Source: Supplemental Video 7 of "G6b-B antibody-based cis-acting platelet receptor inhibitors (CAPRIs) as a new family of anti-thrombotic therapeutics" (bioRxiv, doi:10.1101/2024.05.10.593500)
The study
The authors build antibody fragments that link the platelet receptor G6B to either the collagen receptor GPVI or the Fc receptor CD32A, and test what these and single-target comparison fragments do to platelets in suspension and under flow.

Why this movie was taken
It is one of eight movies, untreated or with different fragments, of human blood perfused over collagen. By its number, the blood here was treated with glenzocimab (0.2 µM, 15 min, 37°C), an antibody fragment that binds GPVI at its ligand-binding site. The frames do not name the treatment, so this rests on the numbering alone. Whole hirudin-anticoagulated blood from a healthy donor flows through a collagen-coated channel at 1,500 s-1 and 37°C for 5 min. Single-panel, label-free differential interference contrast (DIC); grey levels are optical contrast, not a marker. The printed clock runs from 00:40 to 05:00 (min:s), apparently in steps of about 10 s. No scale bar; flow direction not stated. The videocandy.com text is a watermark.

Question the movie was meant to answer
In blood treated this way, do platelets adhere to the collagen surface and form aggregates under flow, and how does surface coverage change over time?

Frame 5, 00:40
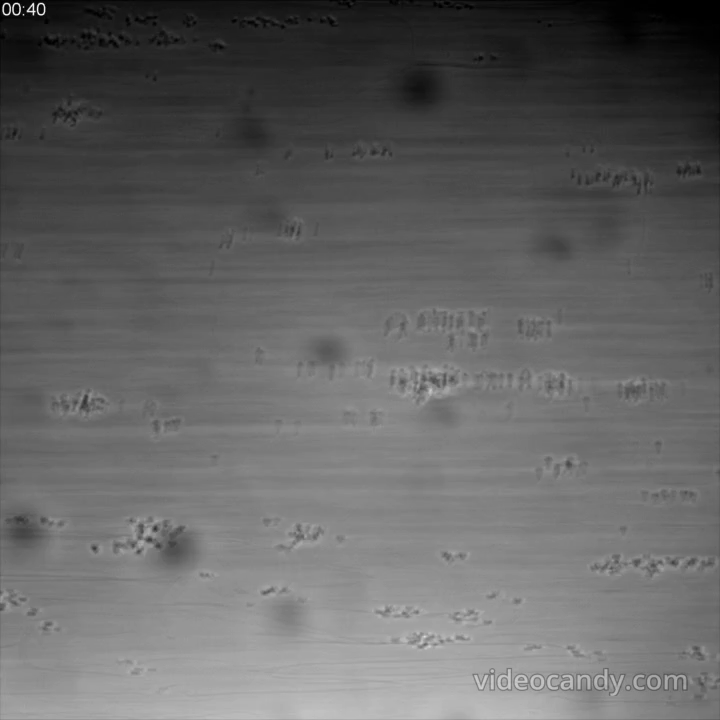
Human platelets are adhering to collagen from flowing whole blood, the first step in plugging a damaged vessel. At shear this high, plasma von Willebrand factor bound to collagen normally catches platelets through GPIb. This slows them enough for GPVI to bind collagen and signal, which activates the integrins α2β1, for firm adhesion, and αIIbβ3, which bridges platelets into aggregates; released ADP and thromboxane recruit more. Hirudin blocks thrombin, so thrombin-driven activation and fibrin should contribute little. If the numbering is right, glenzocimab occupies GPVI's ligand site, and the experiment asks how much adhesion and growth remains without that signal.

By 00:40, the first image of the surface, capture has clearly begun: individual platelets and small clusters sit on the surface, many in rows along the streaks left by fast-moving blood cells, which mark the flow axis but not its direction. Rows could form because platelets follow collagen fibres, some perhaps visible as fine lines, or because bound platelets catch others along the flow. Single platelets are still resolvable in most clusters, suggesting one or few layers, though a few are more compact. The stretched platelet outlines mid-field are probably a focus effect, not spreading. Platelets cover under a tenth of the collagen, against roughly a quarter at the same clock time in the untreated movie, so capture already looks sparse, although poor focus here exaggerates the gap.

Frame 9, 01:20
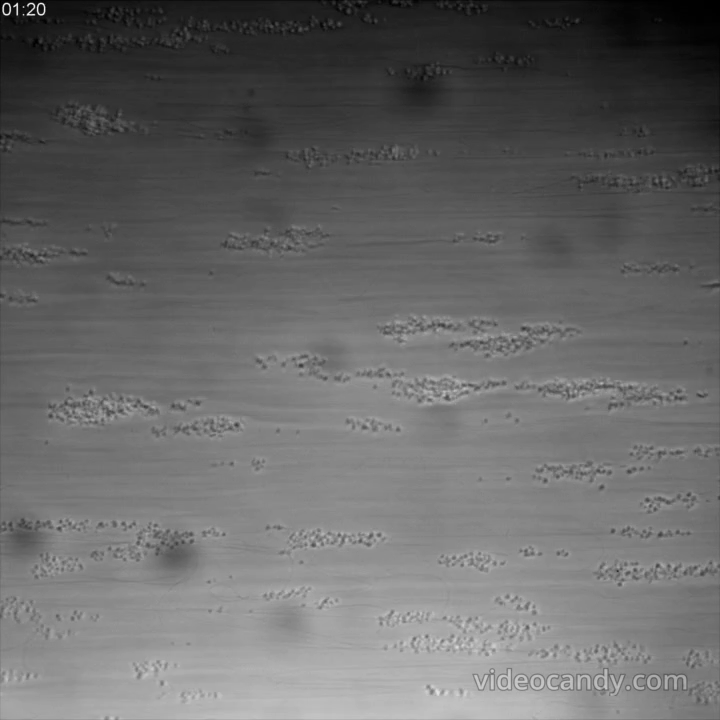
Platelets keep accumulating, mostly by extending patches they had already founded. Over 40 seconds many short rows become longer, wider islands, some neighbours nearly join, and a few new clusters start on bare collagen. Capture therefore clearly outpaces loss, so if GPVI is blocked, the block does not prevent adhesion. GPIb-VWF tethering plus α2β1, or incomplete GPVI blockade, could sustain it; in other work at 1,000 s-1 glenzocimab left platelet adhesion to collagen intact but reduced thrombus volume (PMC11560278).

Several islands keep one end fixed and lengthen mainly toward the other, which tapers. This suggests flow from left to right, with bound platelets helping to catch those passing just downstream, probably through VWF and αIIbβ3, perhaps aided by released ADP. Some rows also follow fine lines, probably collagen fibres, so both earlier explanations for the rows remain open.

With focus improved, the stretched outlines have become small round platelets, supporting a focus effect. Individual platelets remain resolvable even in the largest islands, so growth looks mainly lateral, without obvious tall, fused thrombi. Platelets cover only about 12% of the collagen, against roughly 45% in the untreated movie at this time, where islands are already crowded. That fits weakened GPVI signalling, though it compares only one movie of each.

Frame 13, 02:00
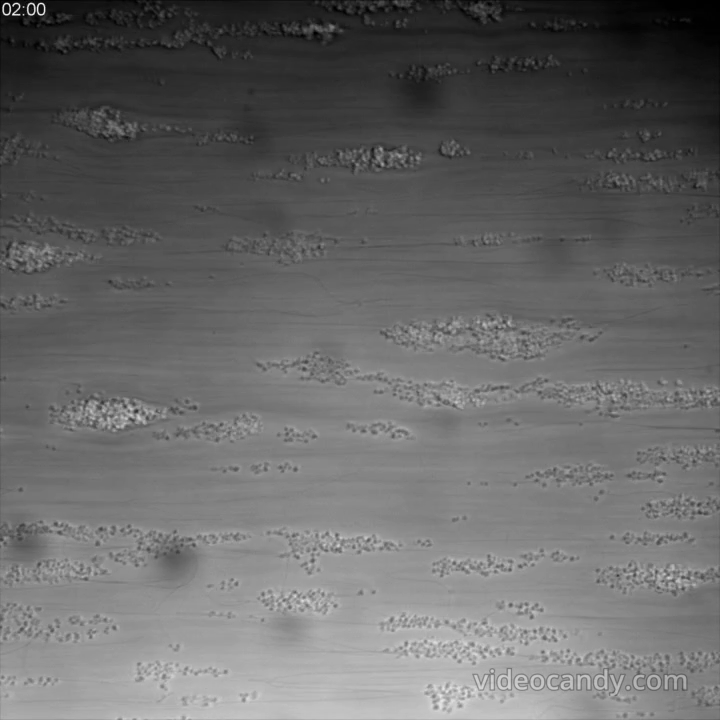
Platelets are now sticking to one another as well as to collagen, so some islands are probably becoming multilayered. Several large ones turn denser and harder to resolve into single cells while their footprints widen little. This weakens my earlier view of mainly lateral growth, although a focus shift may add to the texture. Stacking needs active αIIbβ3 bridged by fibrinogen or VWF, probably sustained by ADP and thromboxane. If GPVI is blocked, residual GPVI, GPIb or α2β1 signalling could start this. It happens on far less surface than in untreated blood: platelets cover about a fifth of the collagen, against about half there at 02:00.

Coverage keeps rising: the two mid-field islands fuse by about 01:40 and then fill in, and rows extend downstream. One lower island grows a short spur across the flow beside a faint line, favouring collagen-fibre guidance there.

Flow is already rearranging bound platelets. Between 01:40 and 01:50 the downstream tip of the upper mid-field row disappears, and a compact cluster of similar size sits just beyond the shortened row, with bare collagen between them. The tip probably tore free as a group, slid several micrometres and re-anchored, so bonds between platelets outlasted their bonds to collagen; the landing of a clump shed elsewhere is less likely. No large island detaches, and much collagen stays bare.

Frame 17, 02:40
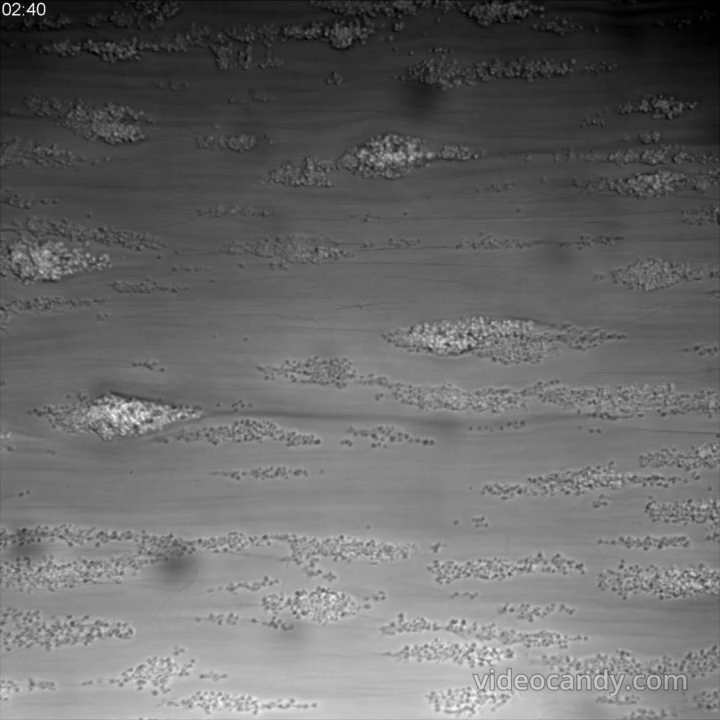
A few aggregates are now growing upward into the stream, while most islands remain low enough to resolve single platelets. The left mid-field aggregate becomes dense and sharply edged, and from about 02:20 a dark wake trails from its tip as blood streaks bend around it. This supports both real height and left-to-right flow. Raised aggregates probably recruit through VWF-GPIb capture on accelerated flow, then αIIbβ3 bridging sustained by ADP and thromboxane. If GPVI is blocked, these steps still build thrombi here, but far fewer: in the untreated movie at 02:40 dense thrombi with deflected streaks fill the field.

Thickening is local: in the largest mid-field island the upstream half densifies while its downstream flank stays loose. The left aggregate also gains platelets upstream, so my earlier view of mainly downstream lengthening was too simple. The upper mid-field aggregate thickens and by 02:40 grows across the gap to the small cluster that separated from it, so the torn row is bridged again.

Coverage rises to about a quarter as lower rows join, but attachment is not uniformly stable: one upper-left island loses its thin downstream tail by 02:10 and later looks looser, probably through shedding or rearrangement of weakly bound platelets.

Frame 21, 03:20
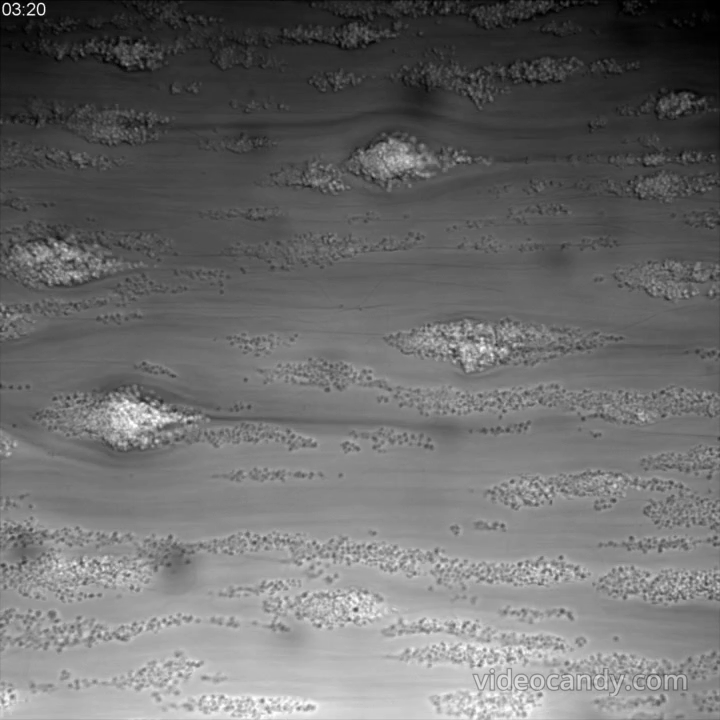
Platelet aggregates are now being remodelled by flow while they grow. In the largest mid-field island, the dense upstream part flattens until single platelets can be resolved. From about 03:00 a spur forms on its lower flank and fills into a compact mound. The dense crest I placed upstream was therefore not stable: its upper platelets probably slid along or were shed while others were captured on the flank. The platelets left upstream keep their positions, so the base seems firmly anchored and only the upper layer mobile. Such looseness would fit reversible αIIbβ3 bridging with weak GPVI signalling, but untreated thrombi also change shape and trail loose material, so it is not evidence of treatment by itself.

Two other aggregates, left and upper mid-field, widen, and streaks of blood now bend around both, so more thrombi probably stand up into the stream.

New founding also continues: between the large islands, two isolated platelets become about seven within 10 seconds, nearly twenty by 03:00 and close to thirty now. Arrivals in successive steps mean platelets are recruited here rather than landing as one ready-made aggregate, each bound cell probably helping to catch the next. Lower rows join end to end and coverage reaches about a third, yet a visible branched fibre nearby holds only two platelets, so not every fibre captures them efficiently.

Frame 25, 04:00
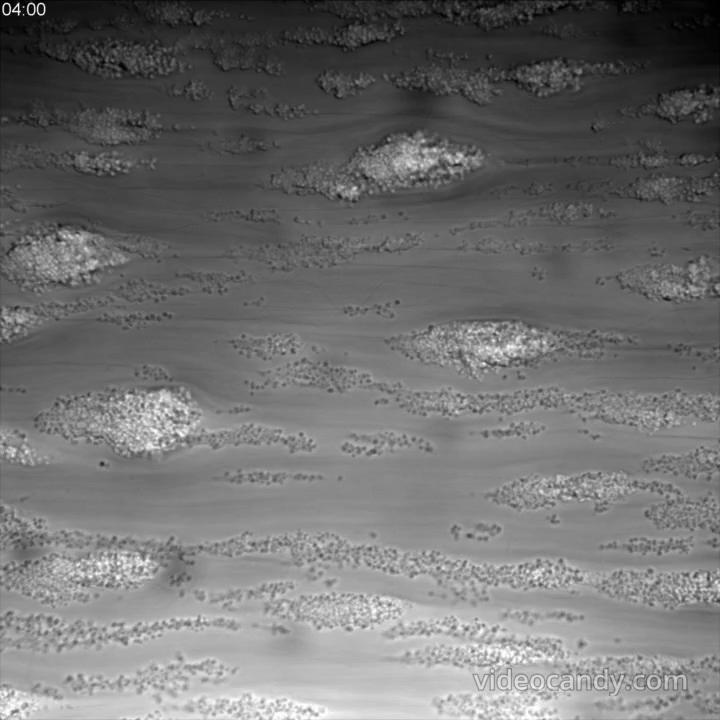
The platelet aggregates are now growing and reshaping mainly toward their downstream ends. In the left mid-field aggregate, the pointed tip fills in steadily until the end is blunt, while the dense part moves downstream and the upstream shoulder becomes resolvable as single platelets. The upper mid-field aggregate thickens over what was a thin tail. In the largest island, the flank mound I described at 03:20 loses its point as the dense zone moves downstream, by about 14 µm in 40 seconds if the magnification matches the untreated movie, so it was transient too. The platelet pattern inside that island shifts the same way, but only about 1 µm per 10 seconds, so creep through short-lived GPIb and αIIbβ3 bonds probably explains part of the movement. In the left aggregate the pattern barely shifts, which favours new capture in the slower flow behind it, perhaps with retained ADP.

The left aggregate's dark wake fades by 03:40, so it was not a lasting sign of height.

Founding continues in bursts: about half a dozen platelets fill the fork of the branched fibre I called almost bare within 10 seconds, by 03:30, and a second group lands just downstream by 04:00. Capture there was delayed rather than absent, and the first arrivals probably caught the rest. Growth still outpaces loss, with no large detachment. If GPVI is blocked, the remaining pathways sustain thrombus growth here.

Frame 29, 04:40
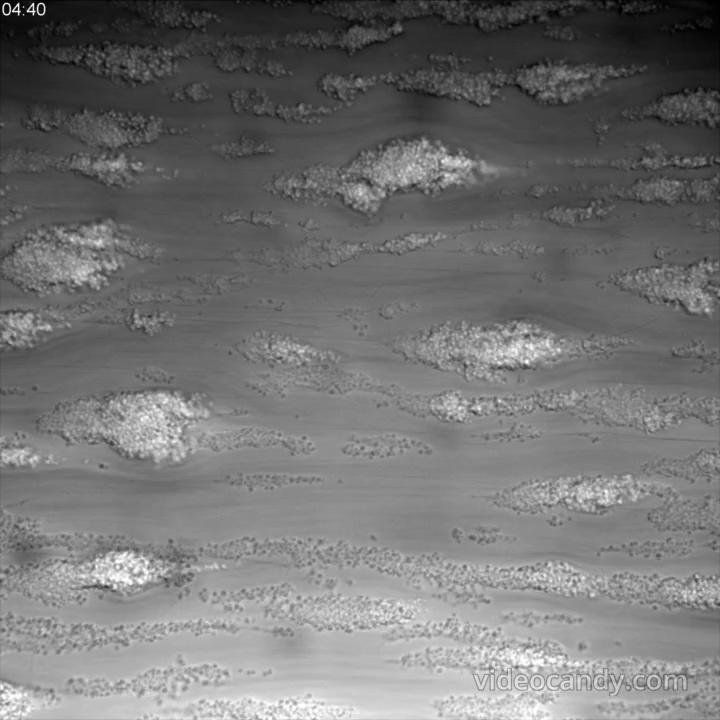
Platelets are now gathering into thicker, more compact mounds more than they are claiming new collagen. In the lower-left aggregate, a long dense zone tightens into a short mound by 04:30, while its upstream part thins to resolvable cells, and at 04:40 a few platelets begin to trail from its downstream end. The cluster founded between the large islands thickens into a tapering mound. Flatter rows also bunch: the downstream end of one central row thickens, and from 04:10 a clump forms within the long row beneath the largest island. A spindle-shaped cell several times longer than a platelet, probably a red cell or leukocyte stretched by the flow, is caught just behind this clump at 04:10 and 04:20 and gone by 04:30. Flow may be pushing weakly held platelets together, or actomyosin may be pulling them in through αIIbβ3; local capture could also add cells. The focal plane has probably risen, blurring flat rows while mounds stay clear, which supports real height differences but makes coverage harder to judge.

From about 04:20, the upper mid-field aggregate trails a lengthening, hazy tip, probably platelets held loosely in the stream, and an upstream-flank mound enlarges, so growth is not only downstream. The left aggregate's blunt end becomes notched, probably by local shedding or shifting. Around the branched fibre, the second group enlarges into a compact clump and a few platelets settle alongside. If GPVI is blocked, the thrombi remain both cohesive and mobile.

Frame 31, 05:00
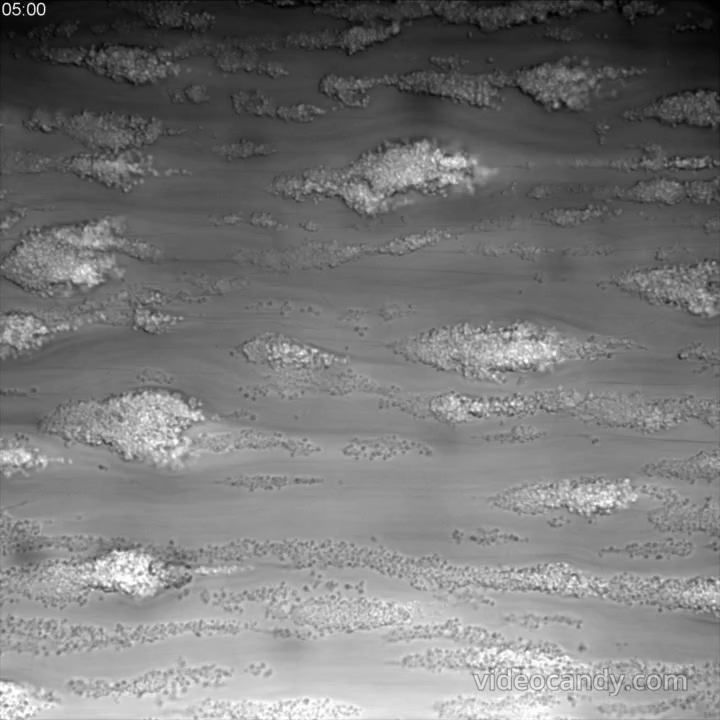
Platelets are still being captured and rearranged at five minutes, but mainly at the edges: the dense cores of the large thrombi have nearly stopped shifting. From 04:30 the dense zone of the largest island holds its position, and the platelet patterns inside it and inside the left and upper mid-field aggregates persist between images almost as well as in the flat, anchored rows, unlike around 03:00 to 03:40. A consolidating core under a loose shell is how such thrombi are described elsewhere, with αIIbβ3 bonds holding the core and GPIb the surface (PMC6763557). Thirty seconds is too short to call it lasting.

The lower-left mound's thin string of platelets lengthens downstream by 04:50 and then fills in, while its dense part spreads the same way; the aggregate at the left edge also trails platelets. Flow is probably drawing out weakly bonded cells, though capture in the lee could also extend the strings. The upper mid-field aggregate's hazy tip shortens, consistent with loose platelets shedding or folding back, and its upstream-flank mound smears downstream.

The short line of new platelets between the large islands gains several cells at its upstream end.

No large thrombus detaches, and substantial collagen remains bare. Platelets cover about a third of the surface, whereas untreated thrombi cover most of it and many stand out of focus. If GPVI is blocked, the block limits thrombus number and size here without abolishing adhesion or aggregation.

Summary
Platelets build thrombi on collagen by capture from flow, firm adhesion, then binding to one another. At this shear, other work assigns these steps to VWF-GPIb tethering, GPVI signalling with α2β1 adhesion, and αIIbβ3 bridging amplified by ADP and thromboxane. At 00:40, single platelets and small clusters dot mostly bare collagen. By 02:00 they have extended into long islands, mostly from existing clusters and partly along probable fibres; some islands are thickening, and one row has already lost its tip to the flow. By 03:20 several aggregates are dense mounds with blood streaks bending around them, so they probably stand up into the stream, while neighbouring rows stay flat. From then on platelets pack into mounds more than they claim new surface. Dense zones shift, mostly downstream (flow probably runs left to right), until about 04:30, when the large cores become steadier; loose tips and strings still form and shorten, implying weakly held outer platelets. Founding continues in bursts, no large thrombus detaches, and much collagen remains bare at 05:00.

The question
Yes, platelets adhere and aggregate under flow in this sample, but less than in untreated blood. Estimated coverage is about 12% at 01:20, 18% at 02:00 and 33% at 03:20, then levels off at 35 to 40%, although late focus changes blur flat rows. The untreated movie gives roughly 45%, 55% and 70% at the same times, and its thrombi become so tall that they leave focus. The movie treated with the CD32A fragment also fills densely, so a fragment alone does not explain the sparse surface. By the captions, the GPVI scFv movie lies between, the G6B-GPVI v1 movie has similar coverage with later mounds, and v2 has similar coverage that stays flat. So if the caption matches, glenzocimab limits thrombus number, spread and height without abolishing any step. Each condition is one movie, possibly from different donors and with different contrast. In other work at 1,000 s-1, glenzocimab reduced thrombus volume without a significant effect on adhesion (PMC11560278), so the lower coverage here goes further than that report. Residual growth could come from incomplete blockade or from GPIb, α2β1 and ADP; the movie cannot tell.

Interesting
1. Platelet age on collagen does not set thrombus height. A cluster between the large islands, absent at 02:00 and loose at 03:20, is a compact mound by 05:00, while an older short row nearby stays flat. Local agonist or VWF supply may decide. The contrast is clear, the cause a guess. Test with confocal height, calcium imaging and P2Y12 blockade.

2. Dense zones move downstream within anchored islands and then stop. In the largest island the zone travels about 30 µm from 03:00 to 04:30, several times faster than the platelet pattern inside it, so creep alone seems insufficient and capture in the lee probably contributes. Untreated thrombi also reshape, so this is not clearly a treatment effect. Track sparsely labelled platelets, with αIIbβ3 or myosin inhibition.

3. Collagen fibres recruit in bursts. A branched fibre holds two platelets at 03:20, fills its fork with about half a dozen within 10 seconds, then gains a second group by 04:00. First arrivals may catch the rest, or a small clump may land. The timing is clear, the fibre's identity inferred. Image labelled collagen and VWF at higher frame rate.

